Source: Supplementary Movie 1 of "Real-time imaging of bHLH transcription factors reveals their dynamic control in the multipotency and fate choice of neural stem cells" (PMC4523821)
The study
The authors review their work following the bHLH transcription factors Hes1, Ascl1 and Olig2 in living mouse neural stem cells, using fluorescent fusion reporters expressed under the genes' own regulatory sequences, and ask how these factors relate to self-renewal and fate choice.

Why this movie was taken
It follows Hes1 protein in self-renewing neural stem cells, grown as a monolayer culture from Venus-Hes1 fusion knock-in mice. Green is the Venus-Hes1 fusion protein, made from the Hes1 locus; its signal is dim, and the cells are also autofluorescent. Single panel, confocal fluorescence time-lapse. The clock at top left reads hours:minutes, from 00:00 to 16:35; 200 frames, which works out at about 5 min per frame. No scale bar is visible in the frames supplied.

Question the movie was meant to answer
How does the Venus-Hes1 level in individual self-renewing neural stem cells behave over time?

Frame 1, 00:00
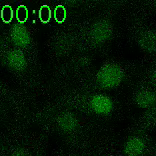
These neural stem cells make Hes1, a bHLH repressor that normally acts in the nucleus to hold down proneural genes such as Ascl1 and so delay differentiation. Notch signalling from neighbours is a main driver of Hes1 transcription, and other growth signals can contribute. In other work, Hes1 protein also binds and represses its own promoter, and both its mRNA and protein have half-lives of only some 22–24 minutes (PMC12084287). Delayed negative feedback with such fast turnover can make the level rise and fall every 2–3 hours, whereas continuous drive could instead settle it at a steady level. Because Venus-Hes1 is made from the Hes1 locus, following it cell by cell can tell these apart, provided the fusion turns over about as fast as native Hes1.

At the start, the cells hold unequal amounts of Hes1. Venus-Hes1 fills about ten rounded to oval areas, most likely nuclei, as expected for a transcription factor. One compact nucleus is the strongest, its larger neighbour is weaker, and several others barely exceed the background, where autofluorescence or focal depth may contribute. This spread could reflect cells at different phases of a changing level, or stable differences between cells; a single time point cannot decide.

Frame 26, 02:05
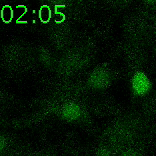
The neural stem cells are changing their Hes1 levels individually, in opposite directions at the same time. One nucleus that was among the dimmer ones gains Venus-Hes1 steadily, about threefold, and is the strongest well before 02:05, so synthesis there probably outpaces degradation. Meanwhile the large nucleus inward of it weakens over the first 40 minutes and then stays low, and two neighbouring nuclei on the far side of the field fade almost to background within about 85 minutes. Such a fall fits a short-lived protein whose synthesis has dropped, possibly through Hes1 repressing its own promoter.

The initially strongest nucleus dims over the first 40 minutes, then partly recovers. Since the ranking has reversed, fixed differences between cells look less likely, and uniform bleaching cannot explain a simultaneous rise. Migration out of focus could account for some fading, but the rising nucleus does not shrink once it is fully in view, so concentration does not explain its gain. No cell has yet shown a clear full cycle, so oscillation remains unproven.

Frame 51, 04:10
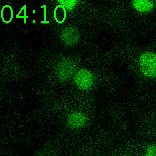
Individual neural stem cells now reverse the direction of their Hes1 change, as expected if Hes1 is pulsing rather than settling at a fixed level. The cell that led at 02:05 loses Venus-Hes1 after about 02:25, reaches a low of roughly half near 03:45–03:50 and is partly recovering by 04:10. Having risen earlier, it has nearly completed one rise and fall, and the fall of about 85 minutes suits half of a 2–3 hour cycle. Its large neighbour, previously low, regains Hes1 about threefold between 02:10 and 02:45, dips by about a third until 03:45, then climbs again. The initially strongest cell climbs until about 03:30–03:50, then dips. A nucleus that emerges beyond the large neighbour by 02:45 is strongest near 03:15 and loses about a third of its signal by 04:05.

These cells peak at different times, so any rhythm is not tightly synchronised across the culture. Falling Hes1 probably releases its own promoter, allowing synthesis to resume, although the frames show only protein. The neighbour's abrupt gain comes with a sharper nuclear outline, so movement into focus may contribute. Several other nuclei also become visible, some by entering at the edges. Repeated cycles are still needed to establish oscillation.

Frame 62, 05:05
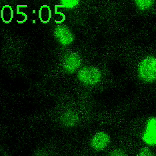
The first full Hes1 cycle is now visible: the cell at the field edge that peaked near 02:20 climbs to an even higher peak at about 04:35–04:40, a little over two hours later, and is falling again by 05:05. Its nucleus is partly cut by the edge, but the centre stays in view. Neighbouring neural stem cells also change Hes1 in opposite directions, which argues against a shared light or focus drift. In the chain of three nuclei, the farthest gains Venus-Hes1 from about 04:20 and is clearly stronger by 04:40. The middle one gains later, mostly after 04:40, while the third passes a shallow high near 04:20–04:40. The isolated nucleus below them fades to a low near 04:50–05:00, so degradation there probably outpaces synthesis.

Another nucleus emerges within the field, barely detectable at 04:30 and distinct by 05:05. About half an hour is fast enough for renewed Hes1 synthesis, but its outline sharpens as it strengthens, so movement into focus could contribute; the same caution applies to the middle nucleus, which also becomes more compact. The very bright, two-lobed body arriving at the edge appears by migration: it could be two touching nuclei or one deformed nucleus rich in Venus-Hes1, and its near-saturated signal says little about Hes1 timing.

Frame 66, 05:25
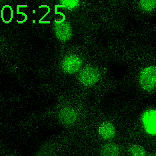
Neighbouring neural stem cells swap their Hes1 ranking within 20 minutes, further evidence that each controls its level on its own schedule. In the chain of three, the middle cell keeps gaining Venus-Hes1 and becomes the strongest, while the third, almost touching it, weakens. The farthest cell, which had been rising since about 04:20, also turns down after 05:05, so its gain now looks like a pulse rather than a move to a new steady level. A loss this fast is plausible for a protein with a half-life near 20 minutes once synthesis has slowed, probably through self-repression. The large nucleus at the field edge also dims, continuing its fall from the peak near 04:40, although movement in depth may contribute.

The isolated nucleus below the chain stays low without a clear recovery. The very bright two-lobed body becomes one smooth oval, which fits one nucleus changing shape or two overlapping; its saturated signal hides any internal boundary.

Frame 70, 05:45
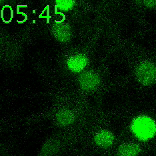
The middle cell of the chain is still in the rising phase of its Hes1 pulse while its neighbours are falling. Its Venus-Hes1 climbs most steeply after 05:35, leaving it clearly the strongest of the three, so synthesis probably exceeds degradation by a wide margin. Its nucleus keeps the same area, so concentration cannot explain the gain. The nearly touching third cell and the farthest cell keep losing signal. Falling on both sides of a rise again argues against a shared illumination change.

The large nucleus near the field edge dims further even as more of it enters view, fitting rapid Hes1 turnover, though its softer outline leaves focal depth possible. Three cells are thus falling over the same period, which leaves room for partial coordination or chance. The isolated nucleus stays low, without a clear recovery.

The very bright body moves inward as a single smooth disc with a sharp outline, only somewhat larger than the nuclei around it, making two touching cells less likely. It is probably a nucleus unusually rich in Venus-Hes1, but its partly saturated signal cannot report Hes1 dynamics.

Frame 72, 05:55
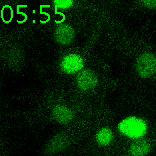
The bright nucleus is changing shape faster than Hes1 synthesis or decay would explain. By 05:50 a bulge appears on one side of the disc, and by 05:55 the body is a smooth oval. It keeps one continuous, sharp outline and shows no gap or furrow, so a single nucleus deforming as its cell migrates is the simplest reading. Overlap with a second nucleus cannot be excluded, because saturation would hide an internal boundary.

Among the readable cells, the middle cell of the chain stays high without a clear further gain, so synthesis and loss may be nearing balance close to its peak. The cells on either side of it remain low. The small nucleus beside the bright one becomes more compact and somewhat stronger in Venus-Hes1, but shrinkage or better focus could concentrate its signal without new synthesis.

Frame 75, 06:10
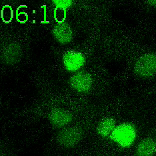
The neural stem cells are mostly moving and reshaping over these 15 minutes, while the middle cell of the chain reaches the top of its Hes1 pulse. Its Venus-Hes1 strengthens slightly by 06:00 and then holds, so synthesis at least matches degradation. The third cell, which had been low, begins to regain signal, while the farthest remains low without a clear recovery.

The small nucleus beside the bright one weakens as it broadens and elongates. Its earlier gain came with compaction, so both changes could partly reflect concentration and dilution, or focus, although Hes1 loss is also possible.

The bright nucleus rounds up again by 06:00, then moves against this small nucleus and tapers toward it by 06:10. It has not split, which favours one deformable nucleus in a motile cell, though overlap remains possible. Contact between the cells could permit Notch signalling, but no response can be read yet.

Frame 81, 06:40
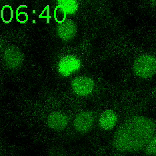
The brightest cell appears to enter mitosis: its nuclear envelope probably breaks down between 06:25 and 06:30, letting Venus-Hes1 spill from the nucleus into the whole rounded cell. The compact nucleus had slid past its small neighbour, still intensely bright; five minutes later an evenly dim oval several times its area occupies the same place and keeps a smooth border through 06:40. The summed signal does not drop with the change, so spreading into a larger volume explains it better than degradation, which would dim the nucleus gradually without enlarging it. Lysis is less likely because the signal stays contained, but no cleavage is visible yet.

The middle cell of the chain stays high while its nucleus changes shape, so its pulse has not clearly ended. The small nucleus beside the mitotic cell strengthens briefly up to 06:30, then falls back by 06:40. The chain cells on either side of the middle one, and the cell at the field edge, also reach small highs together around 06:20–06:25 and ease afterwards. A shared change this modest may reflect focus or illumination rather than separate pulses.

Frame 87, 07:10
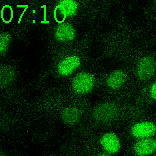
The mitotic cell completes its division, and both daughters re-form nuclei that take up Venus-Hes1. The diffuse oval persists through 06:45, separates into two weak bodies by 06:50, and each holds a compact, much brighter nucleus by 06:55, which strengthens and rounds up by 07:10. This confirms nuclear envelope breakdown earlier and rules out lysis. Re-import into small nuclei probably explains most of the rapid gain, since synthesis alone would hardly act so fast. Both daughters therefore inherit substantial Hes1, broadly alike, though their fates cannot be read. The nucleus against the upper daughter is a pre-existing neighbour.

In the chain of three, the pulses reverse: the middle cell loses Hes1 gradually, at last ending its long high phase, while the cells on both sides regain it. The farthest, which rose and fell around 05:05, thus begins a second rise, strengthening the case for repeated pulses. The small nucleus migrates away from the dividing cell and dims slightly.

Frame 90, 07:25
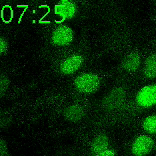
The chain cells continue their opposed Hes1 changes and now converge. The middle cell keeps losing Venus-Hes1 after its long high phase, while the farthest keeps gaining at a similar nuclear size, so concentration by shrinkage is unlikely to explain its second rise. The third roughly holds as its nucleus broadens. All three end at similar levels, but they reach that point from different directions, so this is probably a crossing of phases rather than a common set point. The isolated nucleus remains low.

The two daughters move farther apart and begin leaving the field while still rich in Hes1, so their next pulse cannot be followed. The lower daughter slides past a weaker nucleus that enters beside it; the upper separates from its older neighbour.

A very bright nucleus migrates in from the field edge, so its apparent gain is not synthesis. The small nucleus travels away and weakens with a softer outline, leaving Hes1 loss and a change of focus both possible.

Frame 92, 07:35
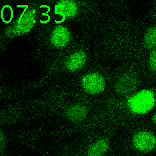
Both daughters of the earlier division leave the field within these ten minutes. The lower is gone by 07:30 and only a sliver of the upper remains at 07:35. They are still rich in Venus-Hes1 when last seen, so they can no longer show whether Hes1 pulses resume in step after mitosis.

The chain cells keep their separate phases. The middle one pauses in its decline, with little net change while its nucleus narrows. The third strengthens as its nucleus rounds up, so concentration may contribute, and the farthest roughly holds near its high. The isolated nucleus stays low.

The very bright nucleus is now fully in view, and its Venus-Hes1 is near saturation. It sits close to one of the faintest nuclei, so neighbouring cells still hold very different Hes1 levels. Its intensity recalls the previous mitotic cell, but nothing yet shows division beginning.

Another nucleus enters fast from the opposite edge, stretched with a weak trailing end, probably deforming as its cell migrates. Its appearance is movement, not new synthesis.

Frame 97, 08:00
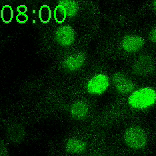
The chain cell nearest the very bright nucleus continues a strong rise in Hes1, while the cell at the opposite end of the chain declines. The rising cell has gained Venus-Hes1 steadily since about 07:20, nearly doubling by 08:00, when it is by far the strongest of the three. Synthesis probably outpaces degradation; its nucleus shrinks only slightly, so concentration explains little of the gain. The middle cell resumes its decline, and the large nucleus near the lower edge weakens without an obvious loss of area. Hes1 is thus rising and falling simultaneously in different cells.

The very bright nucleus remains near saturation without envelope breakdown. The faint nucleus beside it migrates away, and a different one emerges in the gap from 07:50, becoming distinct by 08:00. Ten minutes and a sharpening outline favour movement into focus, perhaps from under its neighbour, though new synthesis may contribute. The isolated nucleus strengthens slightly, at most a tentative recovery.

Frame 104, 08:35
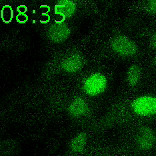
The chain cell that rose steeply before 08:00 now passes the top of its Hes1 pulse. Its Venus-Hes1 stays high through about 08:20, then eases slightly without a clear loss of nuclear area, so degradation is probably beginning to exceed synthesis. Meanwhile the farthest chain cell keeps weakening, ending its second pulse. The middle one stays low, and the large nucleus near the lower edge fades further.

More cells are falling together than before, including the nucleus in the upper part of the field, which also broadens. A small focus drift could contribute, although the isolated nucleus roughly holds and the topmost one does not fade.

The very bright nucleus loses some Hes1 after 08:10 but keeps a sharp outline as it moves back toward the edge, so mitosis has not begun. The nucleus that emerged beside it bends, stretches and slides away, probably deforming as its cell migrates. It then narrows and weakens, and since shrinkage alone should concentrate Hes1, either protein loss or departure from focus is likely.

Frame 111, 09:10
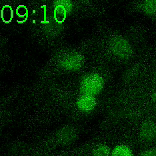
The isolated neural stem cell below the chain finally enters a clear Hes1 rise after staying mostly low since about 04:50, while the chain cell above it passes well into decline. The isolated cell's Venus-Hes1 changes little until about 08:50, climbs by 09:00 and matches its neighbour by 09:10. Its nucleus becomes compact only late, so concentration or better focus may add to the gain, but renewed synthesis probably drives much of it. The two nuclei also migrate together until they touch. Contact could alter Notch signalling, though opposite phases alone do not show that.

The chain cell has now climbed from a low near 07:20, peaked around 08:10 and fallen back to nearly the same level, a pulse of about 110 minutes so far. The farthest chain cell fades almost to background, completing its second fall, while the middle one roughly holds without a new rise. Several other nuclei also weaken, some with blurred outlines, so focus may contribute; the isolated cell's rise argues against a uniform signal loss.

The very bright nucleus leaves the field without dividing in view, and others enter by migration.

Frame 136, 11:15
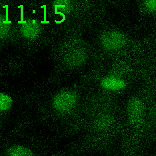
Two chain cells now complete repeated Hes1 cycles, the strongest evidence so far for oscillation. The farthest cell, almost at background from 09:10 to 09:40, regains Venus-Hes1 from about 09:45, is strong by 10:10–10:35 and weakens by 11:15. After its highs near 05:05 and 07:40, this third clear pulse gives intervals of roughly 2.6–2.8 hours, as expected for delayed self-repression by a short-lived protein.

The third cell keeps falling to a low around 10:00, then recovers to a smaller high by 10:35–10:45, about 2.5 hours after its previous one. Its earlier high came near 04:30, nearly four hours before the 08:10 peak, so its timing and amplitude are irregular. It separates from the isolated cell, which peaks near 09:20, stays strong until about 09:50 and fades nearly away by 10:55. Their opposed phases persist after separation, so touching is not needed to maintain them, although the isolated cell may also have left focus. The middle chain cell does not cycle in this time: after its single broad pulse near 06:00–06:30 it only declines.

Near the opposite edge, a large nucleus that migrated in loses much of its Hes1 after 10:35. Its nucleus also narrows, which should concentrate the signal, so degradation is likely, though its softer outline leaves focus possible.

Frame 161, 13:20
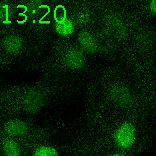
A neural stem cell low in the field builds up Hes1 over about 85 minutes, while the cell above it stays weak throughout. The lower nucleus is modest at 11:55 and roughly doubles by 13:20 with little change in nuclear area, so synthesis probably outpaces degradation. The upper nucleus remains close to background, and its slight brightening around 12:45–12:55 is too small to separate from noise or focus. These neighbours therefore hold very different Hes1 levels, and bleaching or a general signal loss cannot explain the lower cell's gain.

Among the upper cells, one compact nucleus strengthens and becomes the brightest there by 13:20, while a close neighbour loses more than half its signal after 12:25 and another weakens modestly. High and low states thus remain unsynchronised more than 13 hours in.

The cells have migrated extensively: the central nuclei move, stretch and weaken between 11:55 and 12:20, and I cannot reliably carry the chain identities beyond that point. These are therefore additional partial pulses, consistent with oscillation, rather than further cycles of the chain cells.

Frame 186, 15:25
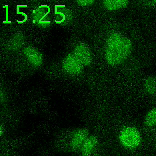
The neural stem cells keep pulsing and dividing. The upper cell of the lower pair, which had stayed close to background, remains weak until about 14:20 and then gains Venus-Hes1 at nearly each step, about threefold in an hour, becoming the brightest nucleus by 15:25. The gain is too large for compaction alone and probably reflects renewed synthesis as self-repression eased.

The strong cell below it migrates along the lower edge, holding a steady level for about an hour, and very probably divides. Its nucleus gives way to a large, diffuse signal by 14:45; two weak bodies follow by 15:05, then two compact, brighter adjoining nuclei by 15:15, as in the earlier division.

Among the upper cells, a nucleus emerging beside the brightest one strengthens and narrows, while one weak central nucleus recovers after about 14:20; focus may contribute. A large, evenly dim body appears nearby by 14:50, brightens gradually and becomes lobed by 15:25. It is larger than one nucleus but smaller than either dividing cell when their signal spread, so overlapping nuclei coming into focus are at least as likely as mitosis.

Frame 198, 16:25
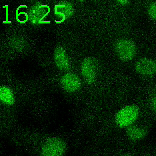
The two nuclei left by the division low in the field lie close together until 15:30, both modest in Hes1, and a nucleus from this group then rises on its own. It migrates inward and gains Venus-Hes1 from about 15:45 to 16:25, by roughly half, without obvious shrinkage, so synthesis probably exceeds degradation, while the nucleus that stays behind changes little. Whether these two are sisters is uncertain: one of the pair broadens at 15:35–15:40, and an extra small nucleus then lies nearby, so a third cell probably passed through. The divergence shows that close neighbours do not stay in step, but not yet that recently divided sisters differ.

The large lobed body resolves into a stronger oval and a weaker nucleus by 15:35, without a bright, matched pair, so overlapping nuclei now look likelier than mitosis. The oval fades nearly away by 16:05, and a nucleus reappears close by at 16:15. Such a rapid return favours focal movement, perhaps with Hes1 change.

The brightest cell leaves by 15:55, still rich in Hes1; another bright one migrates in at the opposite edge, so neither change reports synthesis.

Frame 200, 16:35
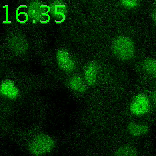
The neural stem cells are still changing Hes1 independently when the movie ends. In the central cluster, the upper elongated nucleus gains Venus-Hes1 over these ten minutes, while the nucleus just below it dims. The dimming nucleus also shrinks, which should concentrate its signal, so Hes1 loss is possible at a half-life near 20 minutes. Its softer outline makes departure from focus equally plausible, and ten minutes cannot establish a new phase. The strongest nucleus low in the field rounds up and migrates away from its weaker neighbour with little net change, and the bright cell at the opposite edge moves further into view, still rich in Hes1.

Overall, Hes1 repeatedly rises and falls in several cells of a culture that continues to divide, without tight synchrony. The best-followed cell pulsed about every 2.6–2.8 hours over its last three peaks, but intervals in others ranged from under two to nearly four hours, and one chain cell showed a single broad pulse. This suits noisy oscillation with delayed self-repression. Only a few cells were tracked through repeated cycles, so regularity needs intensity traces from more cells, and the feedback itself is inferred.

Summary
Hes1 normally restrains proneural genes and so delays differentiation. In other work it also represses its own promoter, and its mRNA and protein have half-lives of some 22–24 minutes (PMC12084287), so delayed feedback can make its level rise and fall. Here Venus-Hes1 concentrates in nuclei and starts uneven between cells (00:00). Several cells then gain and lose it repeatedly, without tight synchrony. The edge cell peaks near 02:20 and again at 04:35–04:40. In the chain of three, the middle cell is high while its neighbours are low at 05:45, and their levels cross by 07:25. The farthest cell nears background by 09:10 and recovers by 10:10–10:35. Some apparent changes come from migration, focus or nuclear compaction, but simultaneous opposite changes rule out uniform bleaching as the main cause. One cell enters mitosis near 06:25–06:30, and its daughters have nuclear Venus-Hes1 by 06:55. A second division is very probable around 14:45–15:15. Cells still hold unequal Hes1 at 16:35.

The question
Venus-Hes1 does not settle at a fixed level in the cells that could be followed: it pulses, with each cell largely on its own timing. The farthest chain cell is the best case, with clear highs near 05:05, 07:40 and 10:30 and lows near 05:45–06:00 and 09:10–09:40, giving intervals of about 2.6–2.8 hours. Others are less regular. The third chain cell peaks near 02:50, 04:30, 08:10 and 10:40, intervals of 1.7–3.7 hours; the edge cell has two peaks 2.3 hours apart; the isolated cell has strong highs near 03:40 and 09:20 with only a small one between; and the middle chain cell makes one broad pulse near 06:00–06:30, then declines for over five hours. Noisy amplitude and period also appear in single-cell Hes1 recordings from other neural stem cells (PMC5050025). The movie therefore answers the question clearly for pulsing, but only partly for sustained, regular oscillation in the population. Few cells were tracked through several cycles, chain identities are lost after about 12:00, and self-repression is inferred, not shown.

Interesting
1. A nucleus near saturation for over an hour entered mitosis, while another very bright one left by 09:10 without dividing in view. The cell that very probably divided at 14:45 held a steady, well below saturating level for the preceding hour. High or sustained Hes1 might accompany late cell-cycle stages, or the pairing may be chance; confidence is low. A cell-cycle reporter and a nuclear marker, imaged in z-stacks, would test this.

2. The first daughters re-formed nuclei rich in Venus-Hes1 within minutes, at similar levels. Inheritance may give sisters similar starting levels without keeping their pulses in step. I am fairly sure of the re-import, but the movie does not settle later divergence: the first daughters left the field, and the second pair could not be told apart from a passing third nucleus after 15:35. Lineage tracking of many sister pairs, with a nuclear marker to normalise intensity, would test it.

3. The isolated cell rose while its chain neighbour fell as they came into contact around 09:10, and they stayed opposed after separating. The isolated cell also ran opposite to the farthest chain cell, which it never touched, from about 03:00 to 10:50. Notch signalling through contact or long processes may alter phase, or independent phases may have met by chance; confidence is low. Phase relations in many touching and separate pairs, with and without a Notch inhibitor, would help distinguish these.

